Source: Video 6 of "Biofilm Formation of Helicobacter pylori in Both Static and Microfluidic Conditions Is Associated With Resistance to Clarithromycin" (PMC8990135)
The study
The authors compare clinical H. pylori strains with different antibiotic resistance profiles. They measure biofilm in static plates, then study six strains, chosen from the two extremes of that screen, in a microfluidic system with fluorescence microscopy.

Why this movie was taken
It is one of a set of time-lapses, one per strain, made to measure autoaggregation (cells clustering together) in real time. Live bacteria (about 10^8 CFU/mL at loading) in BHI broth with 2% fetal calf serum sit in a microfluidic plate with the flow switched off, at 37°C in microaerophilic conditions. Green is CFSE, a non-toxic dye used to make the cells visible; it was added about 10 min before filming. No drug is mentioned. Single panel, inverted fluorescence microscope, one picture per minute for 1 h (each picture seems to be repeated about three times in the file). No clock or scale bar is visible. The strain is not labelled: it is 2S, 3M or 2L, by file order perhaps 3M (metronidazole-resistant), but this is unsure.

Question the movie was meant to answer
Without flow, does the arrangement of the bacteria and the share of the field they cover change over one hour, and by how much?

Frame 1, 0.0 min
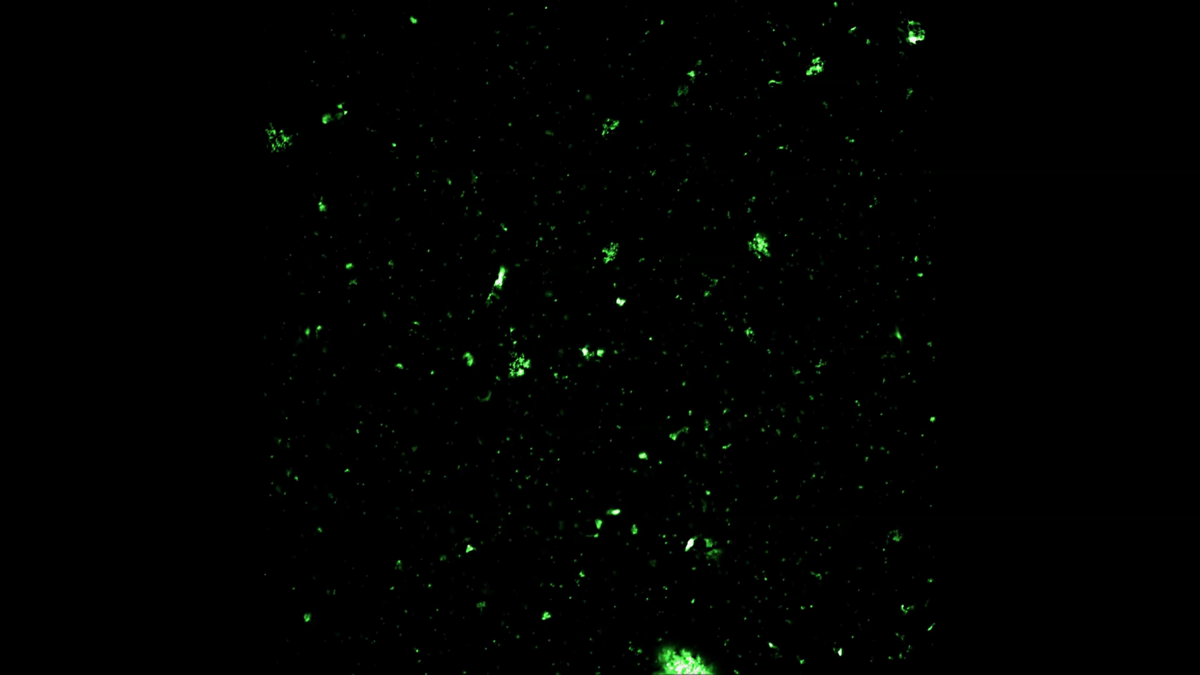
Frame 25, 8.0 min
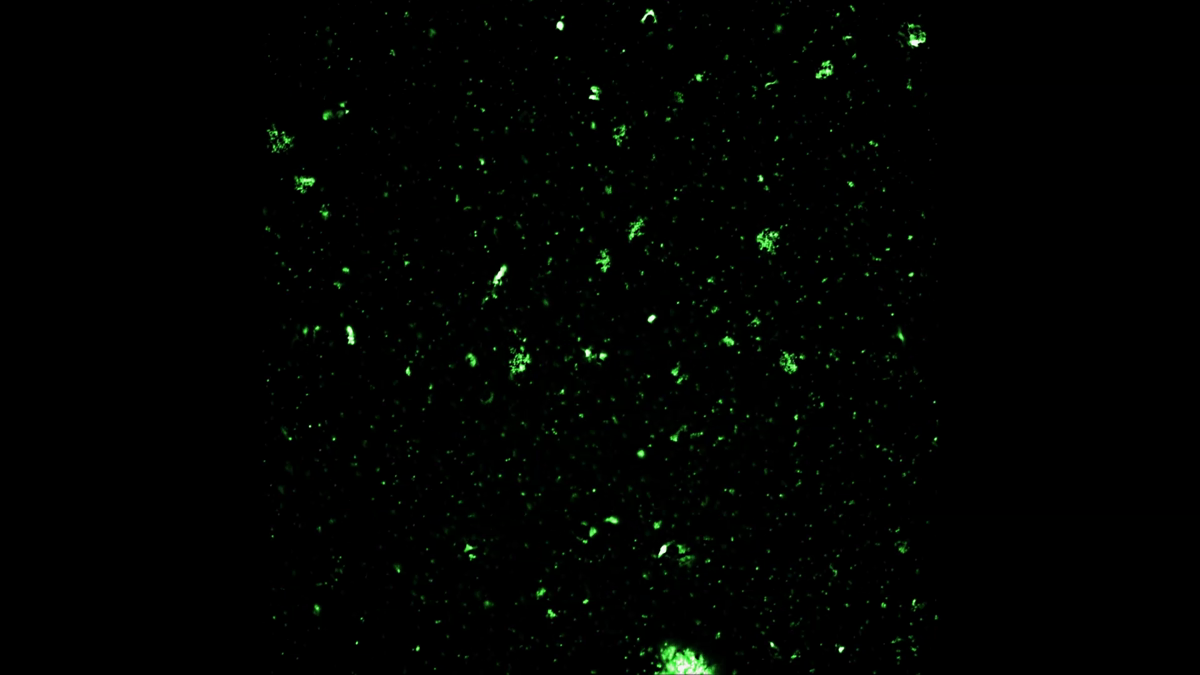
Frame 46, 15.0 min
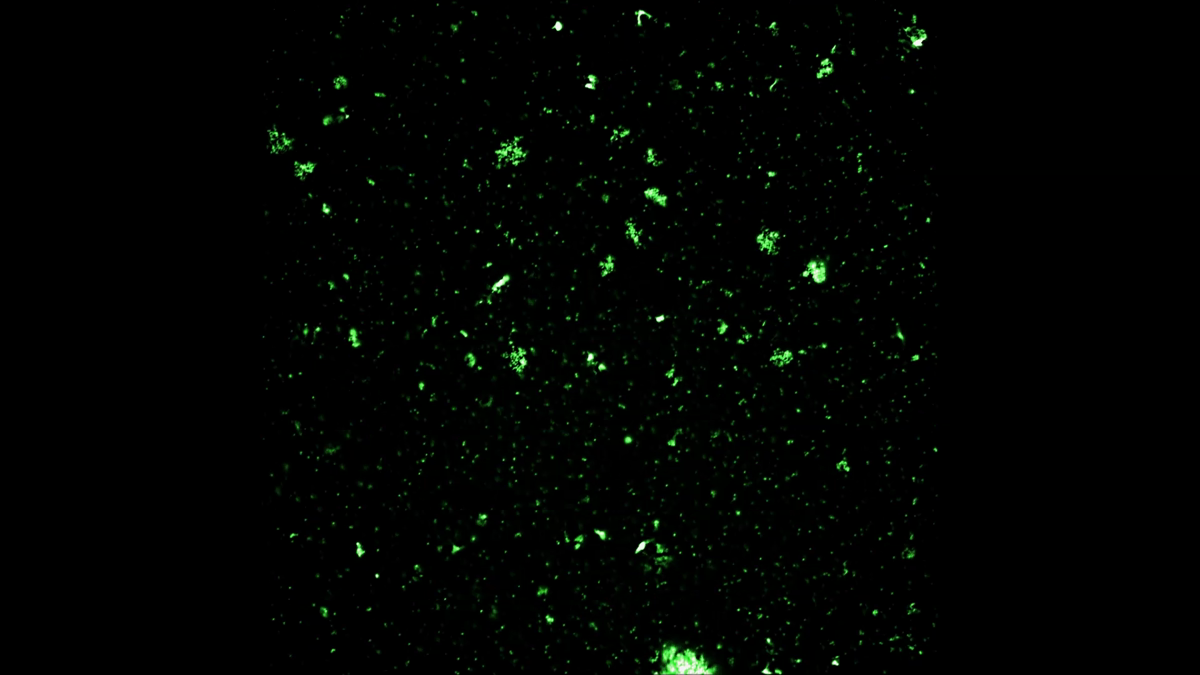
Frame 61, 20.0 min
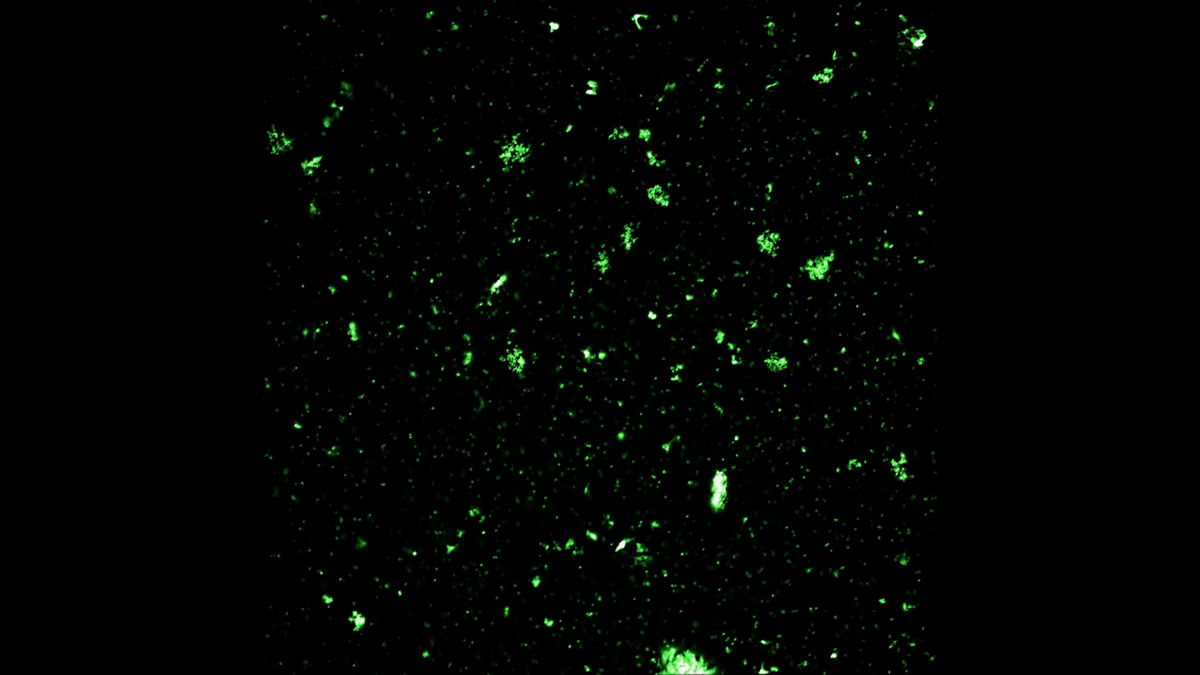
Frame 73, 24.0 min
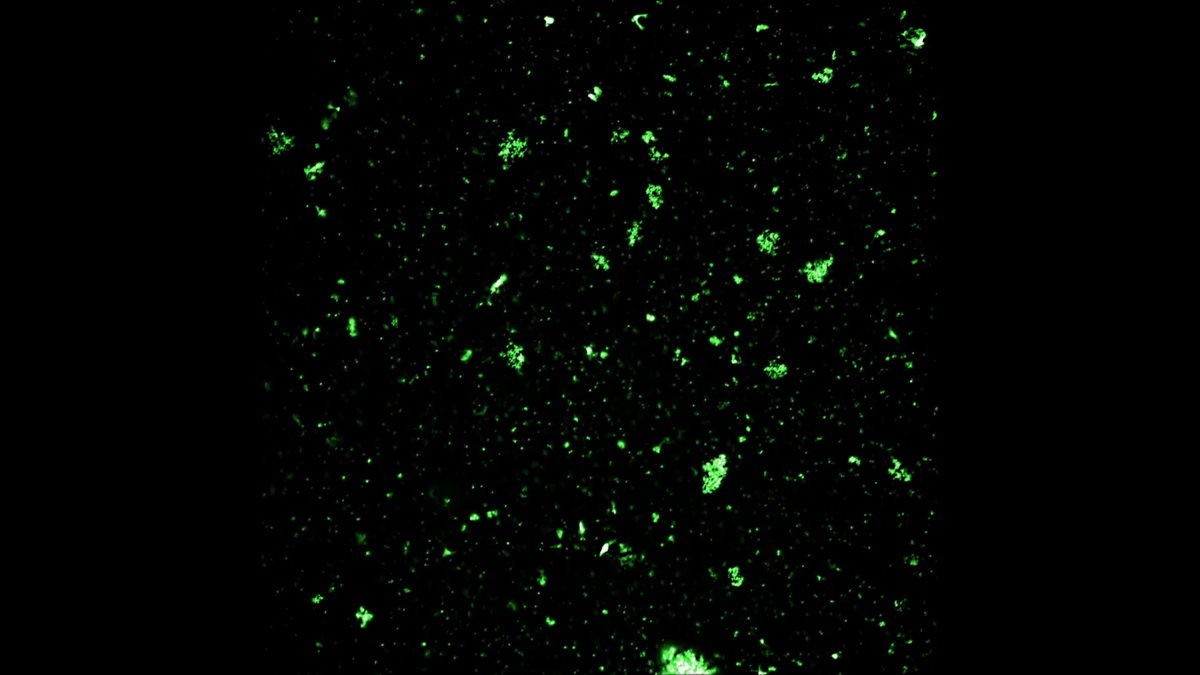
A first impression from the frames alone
Sizeable aggregates still arrive after an hour, later than simple settling should allow. Seen: ready-made clusters reach the imaged plane throughout the hour, some going from blur to sharp in one or two minutes. One of the densest arrives near 20 min and two sizeable ones at 60 min. Clusters hold about half of the lit area at both start and end. Established: larger particles sink faster, so clusters present at loading should land first and their share should then fall. Inference: if the channel is shallow, as microfluidic channels usually are (depth not given), clusters crossing the focal depth in about a minute should have cleared within minutes. The late arrivals would then need a continuing source: clustering in suspension, release from the roof or walls, or slow sideways supply from the wells. If they form in suspension, autoaggregation is active but happens outside the imaged plane, so a floor-coverage readout would miss it.

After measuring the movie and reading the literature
Late-landing clusters fit slow settling through deep liquid
Ready-made clumps of Helicobacter land on the imaged floor throughout the hour, but settling through liquid deeper than a microchannel could account for this, so the late landings do not by themselves show that new clumps are forming.

What cannot be tested comes first: liquid depth, cluster height, scale and imaged site are not recorded, so the cause of the late landings is inferred.

The observation is real. The file holds 61 pictures, each shown three times. The dense cluster at 19-20 min is absent at 18 min, a bright blur a minute later, then flattens into a lasting plaque. The band at 31 min is blurred, then sharp. Two haloed clusters appear in the last picture only. An automatic count finds 31 arrivals, 22 in the first half hour and 9 in the second, a ratio kept at three thresholds. Pasted-in clusters are recovered equally well early and late. The median arrival has 92% of its later signal at once. Half (14 of 28) are blurrier on arrival, against 18 of 172 settled clusters. All six movies show late arrivals, but their rate falls in only four, and none of these falls survives correction for six tests.

The inference rests on a shallow channel, and this is doubtful. The Methods put 1 mL into the inlet and outlet wells with no flow. Channel walls fill little more than half of the Figure 3 panels; no wall appears in any of the six movies. A BioFlux channel is 75 um deep; at the stated density it could cover about 1.5% of the floor. Video 10 covers 15 to 24% whatever the threshold. Video 6 covers 1.1 to 4.0%, so by itself it does not decide the matter. In several millimetres of liquid, loose clusters 20 um across would take about 5 to 57 min to fall, yet pass focus within a minute (densities assumed). This is the deep column that the reader named as refuting the idea.

Some measurements go against plain settling. Large clusters do not land first. Videos 5 and 7 show no decline, and Video 7's largest arrival comes at 50 min. After correction for missed events Video 10 barely declines. Blur on arrival is not above control in Videos 5, 9 and 10. Clustering in suspension therefore remains possible, at about 22% as the main source, and can act together with settling. A floor view cannot separate the two.

The useful point is a caution: coverage, read by the authors as autoaggregation, also counts settling. The nearest review already says that such assays are formally sedimentation assays unless aggregation itself is followed. What is left as new is only the count of late landings in these six movies.

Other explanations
1. New clusters forming in suspension within the hour, then settling (the reader's main inference). About 22% as main source; likely as a minor one. For: no fall in 2 of 6 movies; Video 7's largest arrival is at 50 min; area does not shrink with time; cluster share in Video 7 rises 0.19 to 0.24. Against: clusters abundant at time 0, flat share and fewer late arrivals in Video 6. Not excluded; it can act together with settling.

2. Sideways supply or slow convection. About 9%. For: both wells hold suspension; at a strict threshold Video 6 does not exclude a channel. Against: no wall in 6 of 6 fields; net shift between pictures is at most about 0.6 px in all six. That is a weak test, since one picture per minute would miss fast swimmers or flow above the floor.

3. Release from roof or walls. About 3%. Not testable: the roof is out of view.

4. Display, focus or splice artefact. About 1%. Half the Video 6 newcomers are blurred while settled neighbours are not; the named events are seen in normal-brightness pictures.

5. Growth or crawling together on the floor. Excluded only for the four named clusters (4 of 31 inspected by eye); the median arrival has 92% of its later signal at once.

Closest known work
Nearest: PMC6605025 (Bacterial autoaggregation, opened). Same: static settling assays are often called autoaggregation assays but are formally sedimentation assays, mostly measure aggregation that already took place, and run minutes to overnight; cells may aggregate in solution and then settle. Differs: turbidity at the top of a tube, not floor microscopy. Left as new: only single late landings counted in this H. pylori assay.
PMC8286834 (opened): aggregates settle faster; verify by microscopy or settling.
PMC13393416 (passages): H. pylori aggregates form over hours in shaken liquid, resist vortexing, are mostly small, and sedimentation was an insensitive readout. The last point goes partly against ready settling, though the clusters here are far larger.
PMC11513322 (passages): same group repeats the 1 h CFSE floor-coverage assay in 12-well plates, 1 mL at 1e9 CFU/mL, z-stacks only at the end; no settling correction in the passages read.
PMC4909806 (opened): BioFlux channel 75 um deep, 350 um wide.
PMC11432336, PMC10474055: search hits only.

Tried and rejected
Display gain: three bright pictures rescaled. Repeats: reduced to 61 pictures. Crowding: recall flat in Video 6, falling in Video 10 (40 to 13%) and Video 8 (50 to 27%), so their falls are partly detector loss. Size-ordered settling: not found (r=0.01 here, -0.23 to 0.50 in four others). Bleaching: not seen in followed clusters. Blur on arrival as a general sign: fails in Videos 5, 9, 10. Net sideways drift: none above about 0.6 px per minute. Depth, scale, sinking speed: not measurable from these files.

